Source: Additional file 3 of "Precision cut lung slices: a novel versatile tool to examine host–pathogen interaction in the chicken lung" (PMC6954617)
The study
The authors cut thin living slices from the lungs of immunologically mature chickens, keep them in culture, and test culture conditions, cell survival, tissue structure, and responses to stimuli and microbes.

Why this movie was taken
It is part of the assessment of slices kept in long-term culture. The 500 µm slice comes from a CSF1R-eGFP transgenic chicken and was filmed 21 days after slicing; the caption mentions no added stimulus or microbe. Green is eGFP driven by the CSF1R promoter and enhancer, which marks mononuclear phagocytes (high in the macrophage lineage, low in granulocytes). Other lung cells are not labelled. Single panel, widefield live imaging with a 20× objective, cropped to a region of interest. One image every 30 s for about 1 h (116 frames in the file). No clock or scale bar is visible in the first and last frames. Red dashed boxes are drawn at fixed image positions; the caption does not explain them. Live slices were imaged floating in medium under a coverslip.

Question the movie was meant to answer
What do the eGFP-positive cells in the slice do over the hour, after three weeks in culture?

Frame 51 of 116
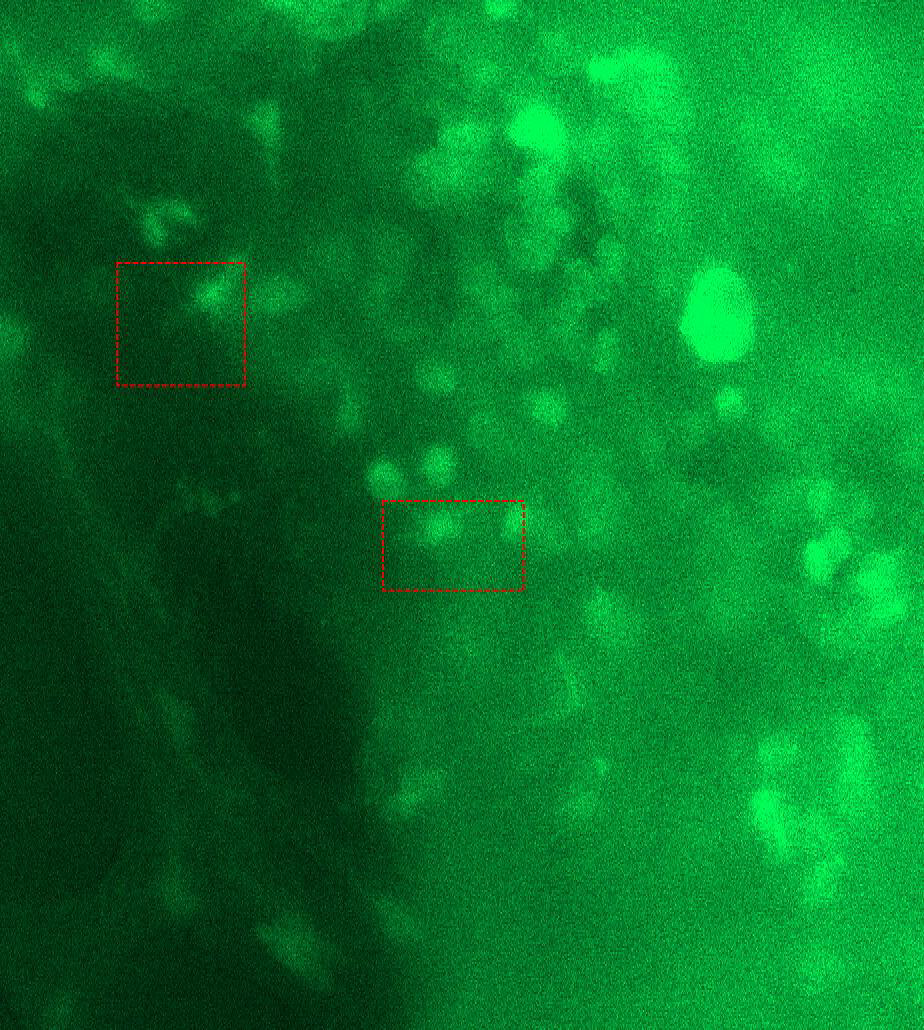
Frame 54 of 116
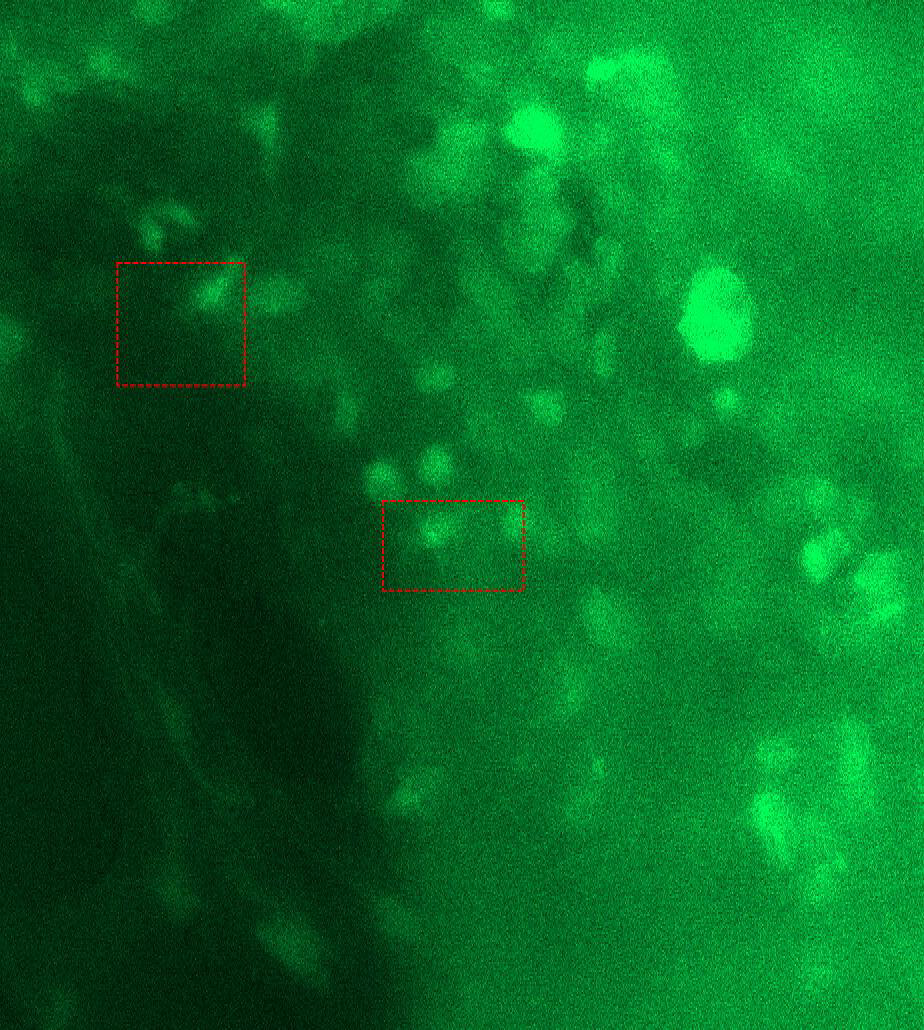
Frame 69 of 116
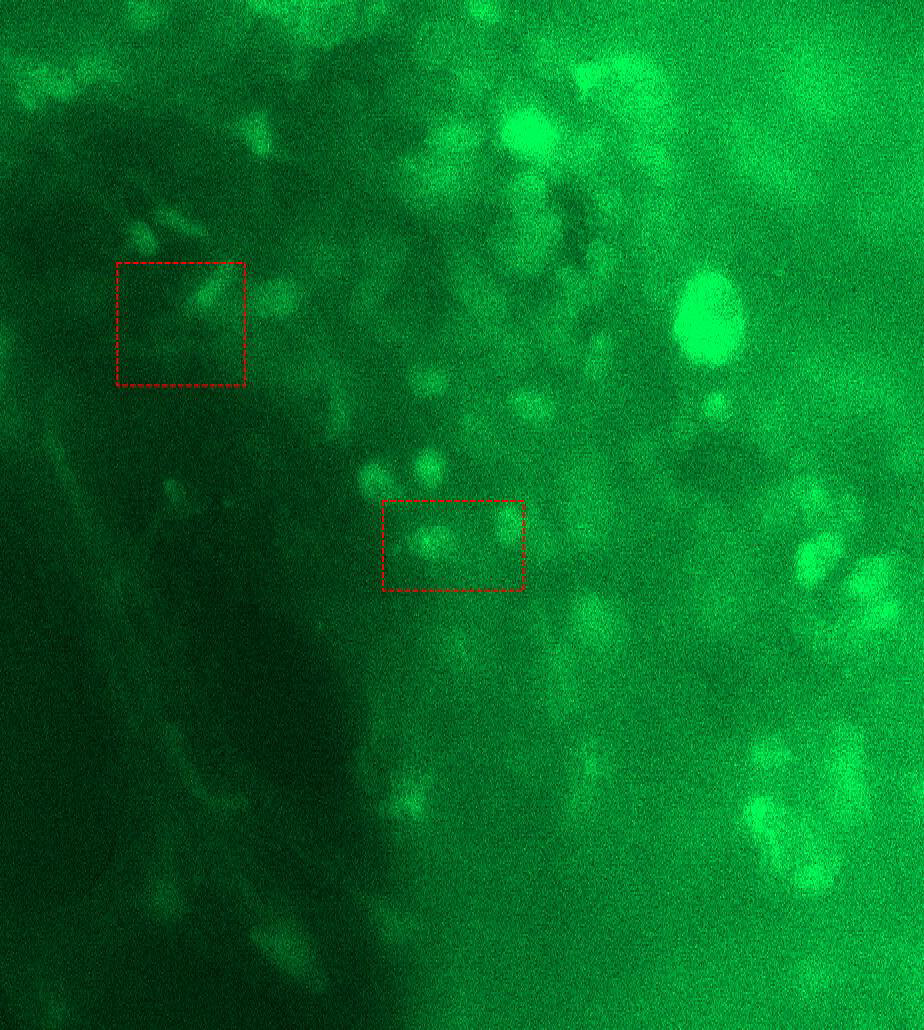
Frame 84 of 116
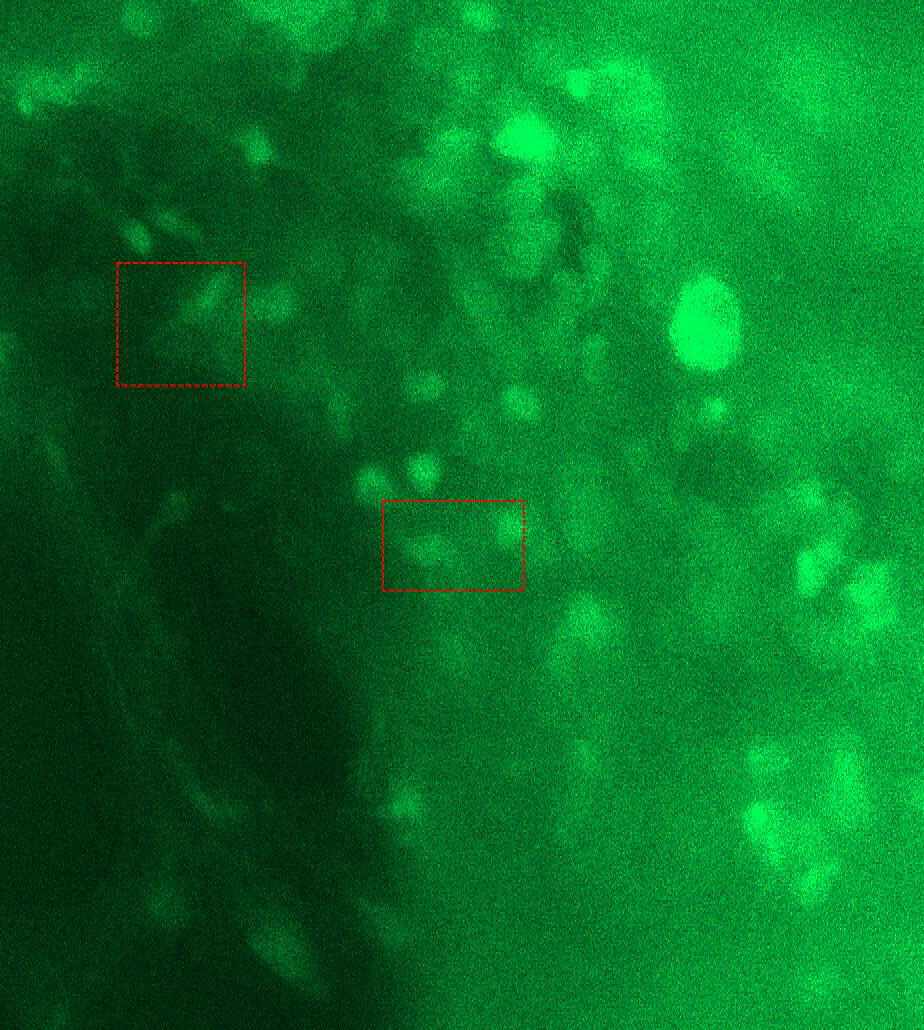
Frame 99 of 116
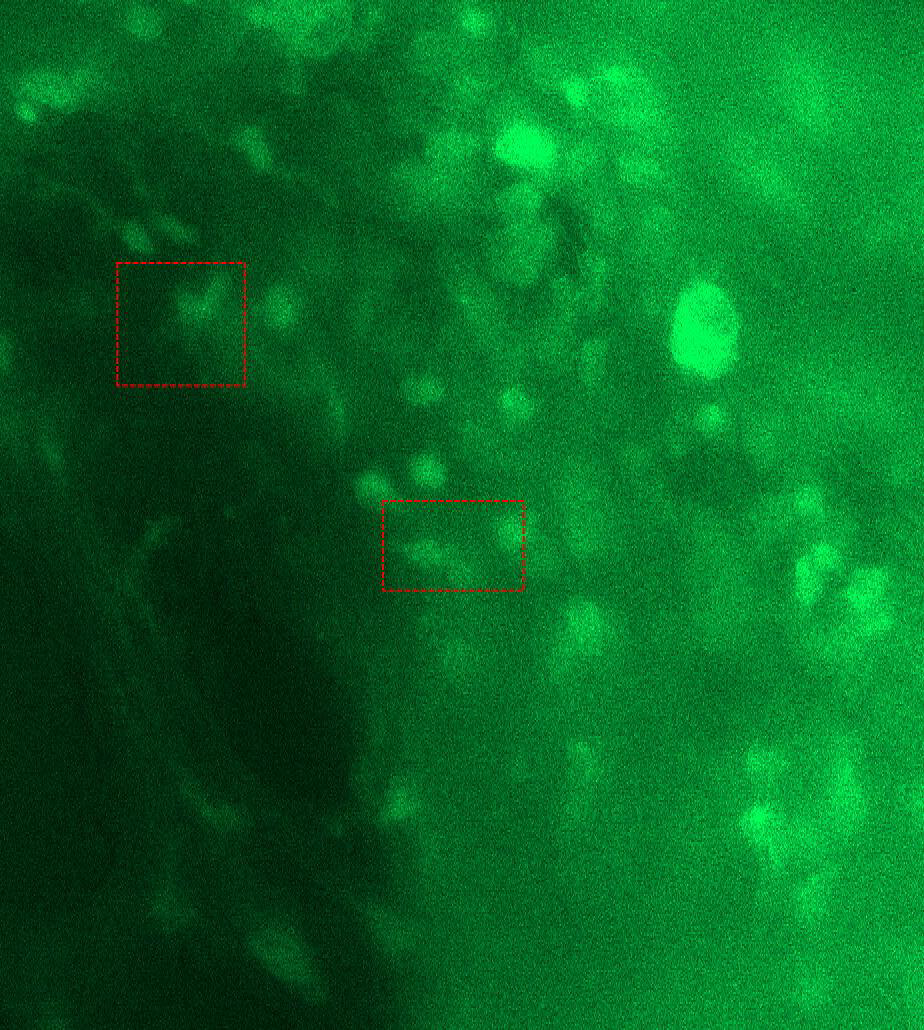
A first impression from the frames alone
A crawling phagocyte reaches a large rounded cell and is no longer resolved as a separate cell, while the rounded cell looks brighter and more lobed. Frames: an elongated labelled cell advances past still neighbours and its signal merges with the rounded cell by about frame 84. The rounded cell is a dim, diffuse patch early on and looks brighter and less even from about frame 83 to the end, and the crawler is not seen leaving. Known: macrophages can fuse, engulf dying neighbours or form stable contacts. Inference: this could be an early step in fusion or engulfment, which would also offer a route to the giant cell in the same slice. Overlap in depth or refocusing of the rounded cell could give the same picture.

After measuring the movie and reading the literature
Crawling phagocyte draws onto a rounded cell
In one chicken lung slice kept alive for three weeks, one crawling immune cell was seen to pull up against a larger rounded one that grew brighter, but the flat images cannot tell whether they overlapped, stuck together, fused or one ate the other.

The decisive tests, depth, membrane continuity and nuclear number, cannot be run on this flat one-colour movie. The check that could be run, whether light leaving the crawler matches light gained by the rounded cell, came out mixed.

What is seen is one event. A labelled phagocyte closes on one larger rounded cell. In crops registered on the rounded cell, the crawler is separate until about frame 74, sends a front past its left side, and joins its outline at about frames 76-80. It is not fully lost by frame 84: its tail shrinks from 1,717 to 826 pixels and is still visible near the end.

The brightening is real. Against four reference cells, the rounded cell gains about 40% in flux and 50% in contrast. It ranks second of 64 tracked objects in contrast gain and first of 54 in central gain. Haze varies, but the giant cell's flux is stable within about 4%. Larger neighbours keep focus; two small ones swing by up to 23%.

The source of the light is less clear. While the cells join, frames 75-91, the rounded area gains 29.7k units and the crawler's area loses 31.1k. But frames 45-75 had already added 35k to the rounded area with no crawler loss. Gain exceeds loss in every later window. The two-cell total was rising before contact, and a symmetric window found only 5k of surrounding loss. So part of the brightening is probably refocusing or a change of shape. The gain also enters on the crawler's side and changes the rounded cell's pattern, so arriving signal probably contributes as well.

Widefield overlap, adhesion, fusion and engulfment all predict arriving signal. The persistent tail, uneven gain and absence of a resolved cup or vacuole do not favour fusion or engulfment; the lack of re-emergence keeps them open. My estimate is contact or stacking with some refocus 52%, refocus or rounding with a coincidental approach 25%, engulfment 10%, fusion 7%, other 6%.

The other 3 movies are day-3 slices at lower power; 0 of 3 show a clear repeat in sampled frames, which is no fair test. The source paper uses this movie only to show motile cells at day 21, and the figures opened do not show the event. Collision and rare fusion, including chicken monocytes with osteoclasts, are known in culture. Only the setting is new. A z-stack with a nuclear dye, or two reporter colours in one slice, would decide it.

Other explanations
1) Refocus or rounding-up of the rounded cell explains the brightening, the approach being coincidental: about 25%. For: early gain without crawler loss; total rising before contact; far side also brightens, 1.17-1.30 with a dip to 1.09; two small neighbours vary by up to 23%. Against: larger neighbours steady, edges not clearly sharper, largest central gain of 54 objects.
2) Engulfment: about 10%. For: shortening tail, compact lobed end state. Against: no cup or vacuole resolved, target motile until contact, tail still outside.
3) Fusion with mixing: about 7%. For: far-side brightening, no re-emergence. Against: gain uneven for about 15 min, far side rises before the crawler loses light, no membrane or nuclear label.
4) Drift or other: about 6%. Crops registered on the rounded cell still show the front moving, but that cell itself shifts 10-20 px against the tissue.

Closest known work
Nearest: PMC7554939 (opened), a review of osteoclast and macrophage fusion: migrating cells collide and detach, and rarely fuse within minutes; it cites films of chicken monocytes contacting chicken osteoclasts before membrane fusion. Same: chicken myeloid cells and contact of a mobile partner. Different: culture, and fusion demonstrated.
PMC6571464 (opened): time-lapse of a live macrophage consuming a dead one and gaining its beads. Different: dead target, tracer beads, hours.
PMC11600601 (opened): review of macrophage fusion; no matching tissue movie in the passages read.
PMC6389226 (opened): reporter-chicken airway phagocytes; no such event in the passages read.
PMC4197536 (not opened): origin of the reporter birds.
Left as new: only the setting, one contact between two labelled cells in a day-21 chicken lung slice.

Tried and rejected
Global brightness change: frame means run 71-135 but giant-cell flux stays within about 4%, so it is mostly additive haze. Repeated frames: none. Saturation: under 0.4% of pixels in sampled frames. Pure scaling of the rounded cell: shape correlation drops. Light balance as proof of transfer: rejected; it holds in frames 75-91 only and failed the symmetric-window control. Aperture flux alone: the 3-cell reference also gained about 20% with unchanged contrast. No fair repeat test existed in the other movies.

